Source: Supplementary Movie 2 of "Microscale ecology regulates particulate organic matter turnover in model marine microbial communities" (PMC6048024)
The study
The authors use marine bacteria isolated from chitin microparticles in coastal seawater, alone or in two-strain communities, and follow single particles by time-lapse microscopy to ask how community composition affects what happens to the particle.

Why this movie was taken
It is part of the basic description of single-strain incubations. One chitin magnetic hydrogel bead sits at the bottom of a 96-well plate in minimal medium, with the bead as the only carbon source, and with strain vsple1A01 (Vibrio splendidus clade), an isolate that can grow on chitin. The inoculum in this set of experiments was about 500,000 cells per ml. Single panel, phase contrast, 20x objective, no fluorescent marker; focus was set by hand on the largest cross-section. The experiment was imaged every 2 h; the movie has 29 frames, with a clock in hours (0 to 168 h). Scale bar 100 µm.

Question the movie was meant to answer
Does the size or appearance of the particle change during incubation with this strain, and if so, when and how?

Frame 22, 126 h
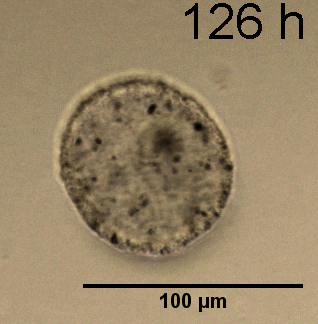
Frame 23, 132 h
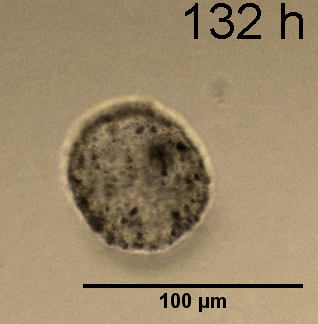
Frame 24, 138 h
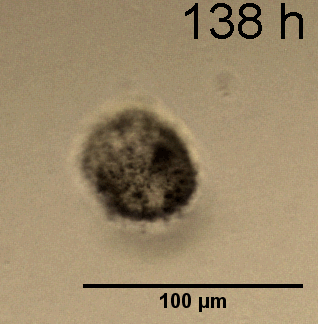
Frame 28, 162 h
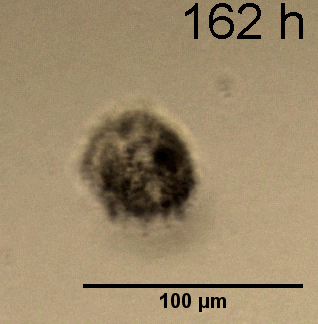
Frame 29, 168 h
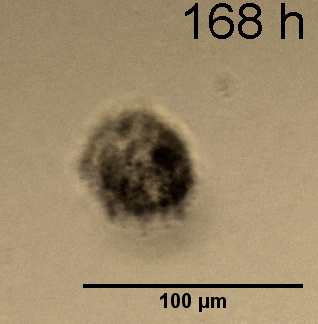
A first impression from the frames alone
Outer size may stop because indigestible grains and cells jam, before all the gel is gone. Seen: after 24 h of rapid retreat the outline stays at about 50–53 µm from 138 h, stopping everywhere within one interval, while grains darken and crowd and the interior settles several per cent. Inference: if the residue's outer size is set by mutual contact of packed grains, hydrolysis could continue inside a fixed outline; this predicts a final size proportional to the grain content of each bead. Chitin exhaustion, resistant crosslinked gel or failing cells are alternatives.

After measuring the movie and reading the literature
Eaten bead leaves a grain-packed remnant
In one bead eaten by bacteria, the dark grains inside are swept together and kept, and shrinkage nearly stops at about a tenth of the starting volume while the remnant still tightens by about 5%; whether touching grains or simply the end of the chitin stops it is untested.

What is missing comes first. Deciding whether grains jam before the gel is gone needs a chitin stain, sugar release after the stop, or remnant size against grain load in many beads. None can be done here: one bead, no label.

When this marine Vibrio eats the bead it leaves the black grains behind. The beads are sold as magnetic; that the grains are the magnetic filler is an inference. As the surface retreats, grains gather in a rim 2-3 µm thick. Summed darkness is kept, with a 20% rise, while volume falls roughly tenfold. The late dark ball is mostly the original grains brought together.

The stop is real for this bead. Between 132 and 138 h all 24 sectors retreat; from 138 to 168 h, 21 of 24 move less than 1 µm (OD >0.15), and diameter stays at 50-53 µm. The remnant is about 9-11% of the starting volume.

The inside tightens by about 5% linear afterwards, over half of it in the first 6 h, with 34 of 41 patches moving inward. Blur matched to the real softening gives at most 0.4%, and static beads mostly 0.3% or less, with one value of 1.5%. A refocus to another plane was not simulated.

One result goes against jamming. At OD >0.3, 14 of 24 sectors of the dense edge also retreat, by 1.2 µm on average. So the packed body shrinks with its contents, and mainly a faint outer contour stays. A scalloped fringe below the core suggests that grains lying on the plastic hold part of that contour.

The paper's curves give mixed help. In Supplementary Fig. 5, 18 of 18 panels for three strains of very different speed end above zero near a tenth, as expected if bead content matters more than strain. Bacterial DNA levels off at about 115-128 h and viable counts are lower later, which fits food running out. Yet the floor for this strain alone varies from about 0.1 to 0.05 to 0.01-0.02 between experiments, which argues against a floor set by grains alone, unless hand outlines were scored differently.

The best account is a leftover heap of filler with chitin nearly spent (about 0.6). Jamming with continuing hydrolysis is possible but weaker (about 0.12). The floor is plotted in the source paper, without comment in what I read; build-up of indigestible matter at a digested surface is known for lignin (PMC5880018). For this bead, outline volume near a tenth should not be read as remaining chitin without a stain.

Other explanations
(a) First reader's version: contacts fix the outer size while appreciable gel is still hydrolysed inside. FOR: 21 of 24 sectors fixed at OD >0.15 while 34 of 41 patches move inward; rim density fitted at 132 h (about 0.020/µm) is already at or above the final mean (about 0.012-0.013/µm), with a less grain-dense centre. AGAINST: 14 of 24 sectors of the dense edge also retreat (OD >0.3), so the packed body is not locked; over half the motion is in the first 6 h; motion does not show gel; the rim fit is unstable between sectors. About 0.12.
(b) Fainter outline held by loose grains or debris on the plastic floor. FOR: scalloped fringe below the core; fainter contour stable while dense edge retreats. AGAINST: fringe is seen mainly on the lower side but the stop is nearly all round. As a contributor, about 0.35.
(c) Grain or cell crust seals in undigested gel. Compatible with the less dense centre; untested; about 0.1.
(d) Resistant crosslinked chitin or failing cells. Viable counts fall later, but fast and slow strains show similar floors. About 0.12.
(e) Focus. Blur alone gives at most 0.4% contraction against 4.8%; a refocus to another plane was not simulated. About 0.07 for the contraction, negligible for the stop.
(b) and (e) can act together with the others.

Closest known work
PMC6048024 (source, opened): plots the same nonzero floor; no explanation in what was read.
PMC5880018 (opened), the nearest on mechanism: in enzyme digestion of pretreated grass, indigestible lignin builds up at particle surfaces and blocks enzymes, leaving carbohydrate. Same: indigestible matter gathers at a receding digested surface. Different: no bacteria, no gel bead, a barrier rather than contact, no sizes.
PMC4915023 (opened), PMC7532721 (opened): same bead product; no remnant in passages read. PMC12448291 (opened): chitin particle communities; no remnant in passages read.
Ten searches gave nothing closer in titles and openings.
Left as new: only the one-bead measurements of grain sweeping, kept darkness, and about 5% tightening after the stop.

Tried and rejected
Texture outline included the shadow below the remnant (62-63 µm), so OD thresholds were used. Half-level contours before 132 h are unreliable. Shell-plus-core fits vary between sectors and were not used to claim full packing. Peak-darkness radius after 138 h (11.5-15.2 µm, not monotonic) was too noisy to show a shrinking core. Debris registration was too noisy to exclude small shifts; strain fits remove translation. The OD >0.4 sector test failed to run because some sectors never reach it. My first draft said the outline was fixed at all thresholds in nearly all sectors; a check narrowed this.

